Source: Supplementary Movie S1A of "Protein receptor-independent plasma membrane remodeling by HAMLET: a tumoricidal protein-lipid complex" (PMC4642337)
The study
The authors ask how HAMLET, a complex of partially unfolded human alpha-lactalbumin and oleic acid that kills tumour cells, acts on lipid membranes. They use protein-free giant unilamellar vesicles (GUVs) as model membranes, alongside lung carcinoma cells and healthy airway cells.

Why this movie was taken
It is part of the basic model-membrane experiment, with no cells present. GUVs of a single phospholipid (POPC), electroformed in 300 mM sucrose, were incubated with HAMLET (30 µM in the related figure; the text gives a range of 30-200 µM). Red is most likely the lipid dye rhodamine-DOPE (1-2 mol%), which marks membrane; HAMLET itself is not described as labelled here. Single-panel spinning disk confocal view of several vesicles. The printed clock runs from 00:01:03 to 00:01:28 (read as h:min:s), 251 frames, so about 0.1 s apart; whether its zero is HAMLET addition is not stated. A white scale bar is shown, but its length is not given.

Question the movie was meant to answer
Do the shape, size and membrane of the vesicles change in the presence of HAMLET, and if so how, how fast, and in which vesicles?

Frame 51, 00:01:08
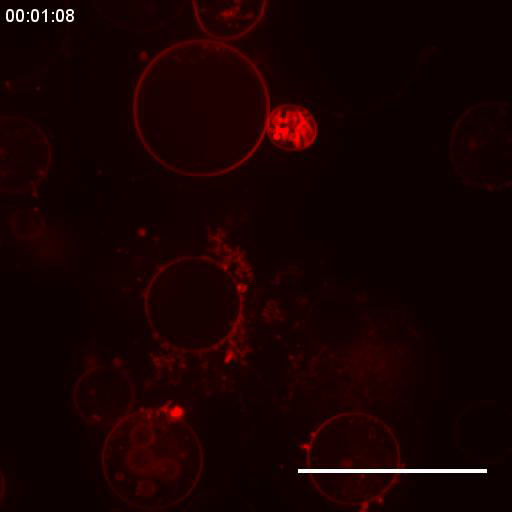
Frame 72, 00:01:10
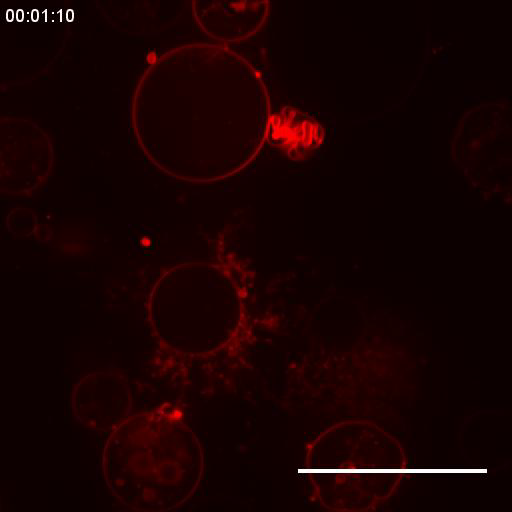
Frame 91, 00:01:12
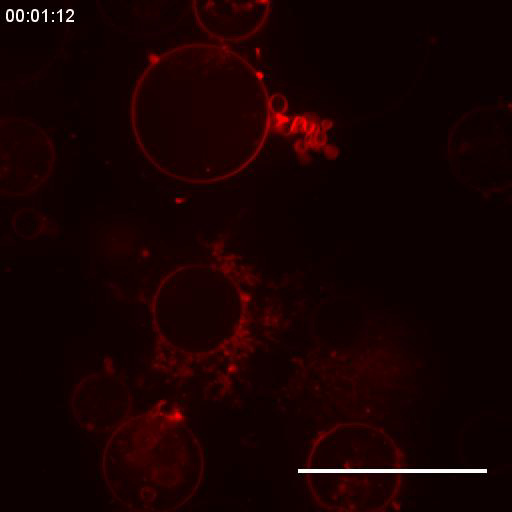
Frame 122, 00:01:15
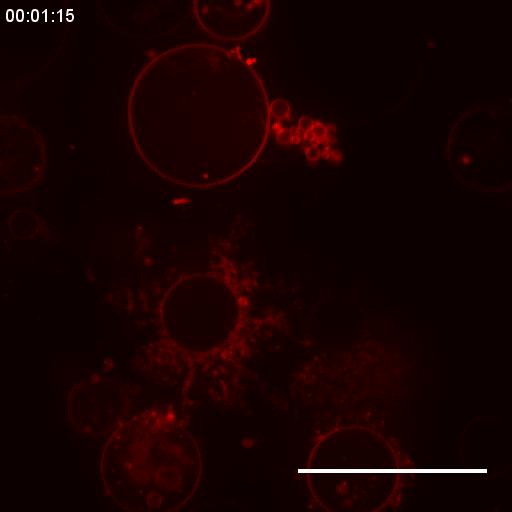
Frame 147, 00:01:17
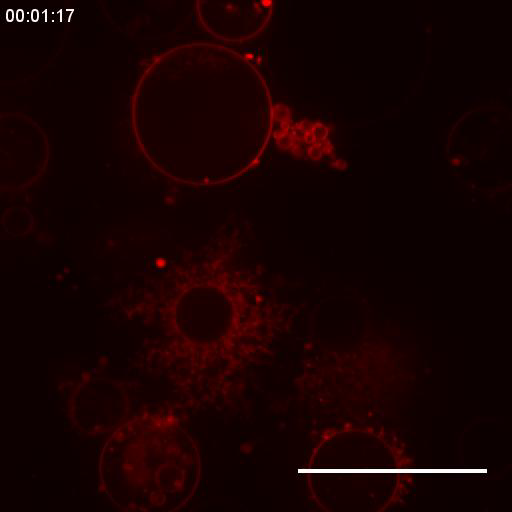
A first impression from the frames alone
The late speed-up of the collapse may be Laplace leakage through a nearly fixed leak, not a widening pore. Seen: my rough contact-sheet diameters in panel pixels are about 70 (frame 58), 66 (91), 60 (115), 54 (129), 46 (143), 38 (151), 33 (158) and 23 (172). Shrinkage therefore accelerates while the outline stays round. Established: if tension and pore size are constant, outflow driven by 2 x tension / R makes R to the fourth power fall linearly, so R itself falls faster as the vesicle shrinks. Between about frames 91 and 151 the fourth-power slope varies by only about 1.3-fold, and it is within about twofold of the earlier creep. Inference: most of the apparent second phase in the notes could be geometry, with little change in leak size or tension. The truly odd parts would then be the first 0.7 s, when the slope is hundreds of times steeper, and the slowing below about a tenth of the starting radius. A constant tension while area is being removed would suggest that conversion into tubules sets a tension plateau, as a coexisting membrane reservoir would.

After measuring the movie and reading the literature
Vesicle's late speed-up is not fixed-leak geometry
The shrinking vesicle does speed up late in its collapse, but frame-by-frame fits show its emptying strength rising about threefold and then falling, so a fixed leak at constant tension does not explain the speed-up; a second vesicle (2 of 6 measured) shows the same rise and fall after a slow creep, and the cause is unknown.

What cannot be settled comes first. No movie measures tension, pore size or solute loss, there are no z-stacks, and the trigger I suspected for the speed-up did not repeat.

When HAMLET collapses a lipid vesicle, the lumen here first shrinks violently, then creeps, then speeds up. The reader proposed that the late speed-up is mostly geometry: with a fixed leak and constant tension, Laplace pressure rises as the vesicle shrinks, so R^4 falls linearly and R plunges by itself.

The acceleration is real. Circle fits give a round lumen falling from 44 px at frame 60 to 19 px at frame 162, with residuals under 1 px. The explanation fails its own test. The R^4 slope is 1.8-1.9 x 10^5 px^4/s over frames 56-80, climbs to 5.4 by 128-140 and drops to 2.3 by 152-164. It looks steady between frames 91 and 151, where R^4 is indeed the best single power, because that window straddles the maximum. Over frames 60-155 a straight R^4 misses by 0.75 px, against frame noise of 0.08 px. A second edge definition agrees. Inward speed rises 6.6-fold; geometry supplies about 2.2-fold.

Focus is an unlikely cause. A focus jump changes a neighbour by over 2 px but steps this vesicle by under 0.2 px, and no fixed physical offset straightens R^4. Slow drift remains possible.

Across six vesicles in five movies, none keeps one R^4 slope through the measured collapse. Two of six, S1A and the right-hand vesicle in S1C, creep, then show about a threefold rise over 2-3 s, then a fall; the S1C neighbour stays constant in size. S1B and S5 only slow down, and S8 starts from rest and then slows. One vesicle speaks partly for the reader: S1C lower left holds a roughly constant slope for 7 s, although its rim is blurred.

Something beyond geometry changes in S1A, either leak x tension or the rate at which wall becomes tubules. That is inference. In S1A the tubule carpet spreads around the rim as the rate rises, but in S1C coverage is flat or slightly lower at the step, so tubule spread is not supported as the cause.

The paper already plots this vesicle's diameter and calls it two regimes of shrinkage (Fig. 1C). It also reports that a fluorescent sugar entered only after collapse, which sits awkwardly with a standing leak, although outward flow could hinder entry (inference). The nearest relatives opened are melittin's phased shrinkage and pore-driven collapse into tubes. This is an already plotted acceleration with an explanation that the frames reject; the threefold rise in two vesicles is a modest lead.

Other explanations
(1) Fixed leak and constant tension (R^4 linear) through the whole second phase. For: best power in frames 91-151; a roughly constant slope for 7 s in the S1C lower-left vesicle. Against: curvature over 60-155; no constant slope over the whole collapse in 6 of 6 vesicles. About 0.07 as the whole account of S1A; about 0.3 as an approximation in mid-collapse.
(2) Constant area conversion (R^2 linear). For: roughly level area loss after frame 128. Against: a fivefold rise before it. About 0.2, late part only.
(3) Constant volume outflow (R^3 linear). For: best power in frames 120-150; a two-segment R^3 fits best of the broken lines (0.18 px in S1A; 0.15 px in S1C, whose window 110-258 runs past reliable half-maximum tracking). Against: it slows after frame 152. About 0.2, later part only.
(4) Slice off the equator. For: focus jumps occur at frames 47-48 and 155-156. Against: the upper neighbour changes by over 2 px at 47-48 while the central radius steps by under 0.2 px; fixed physical offsets make the R^4 fit worse (0.75 px at zero, 0.85-1.20 px with offset); only an unphysical negative offset helps, to 0.67 px. The S1C neighbour stays at 69.1-69.3 px. Slow drift in S1A is not excluded. About 0.1.
(5) Tubule haze biasing the edge. Against: half-maximum and gradient edges agree. About 0.05, larger at small R.

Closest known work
Nearest: PMC4642337 (opened; source) plots the same vesicle's two-regime diameter curve. What is left is only the rejection of a simple leak law and the measured rise and fall in R^4 slope in 2 of 6 vesicles.
PMC3705284 (opened in passages): melittin 'phased shrinkage' - particles form on the liposome surface, then rapid shrinking. Same kind of event; different agent, lipid (50% PG) and dark-field imaging; no power-law analysis seen in the passages read.
PMC8188222 (opened in passages): charged GUVs collapse into tubular networks by pore expansion, tubes starting at the pore rim. Same end product; here no open pore is visible and the lumen stays round.
PMC6382306 (opened in passages): nanoparticles shrink and destroy GUVs, with stable nanometre pores proposed; no leak law in the passages read.
PMC2826418 (opened in passages): HAMLET binds GUVs and causes leakage from LUVs; no shrinkage kinetics in the passages read.
PMC11481189 (abstract opening only): vesicle explosion under asymmetric oxidation.

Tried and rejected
Tubule coverage as trigger: fits S1A, fails in S1C, dropped. An abrupt switch: the rise takes about 2.4 s in S1A and about 3 s in S1C, so 'abrupt' was dropped. Fixed slice offset: does not rescue R^4. Single powers from -2 to 10 over eleven windows: the best power depends on the window. In S1C a straight power law keeps improving up to about R^8 and still misses by 0.5 px. Broken lines: residuals stay correlated (lag-1 0.69-0.95 in S1A and S1C), so no formal ranking is claimed. Lower-left and lower-right S1A vesicles could not be tracked. The S1C half-maximum track fails by about frame 266, so a gradient edge was used; S1C lower-left is unreliable after about frame 100 and S5 at small radius. S6 and S7 were not opened. Literature searches found nothing closer on R^4 laws in tubulating vesicles.

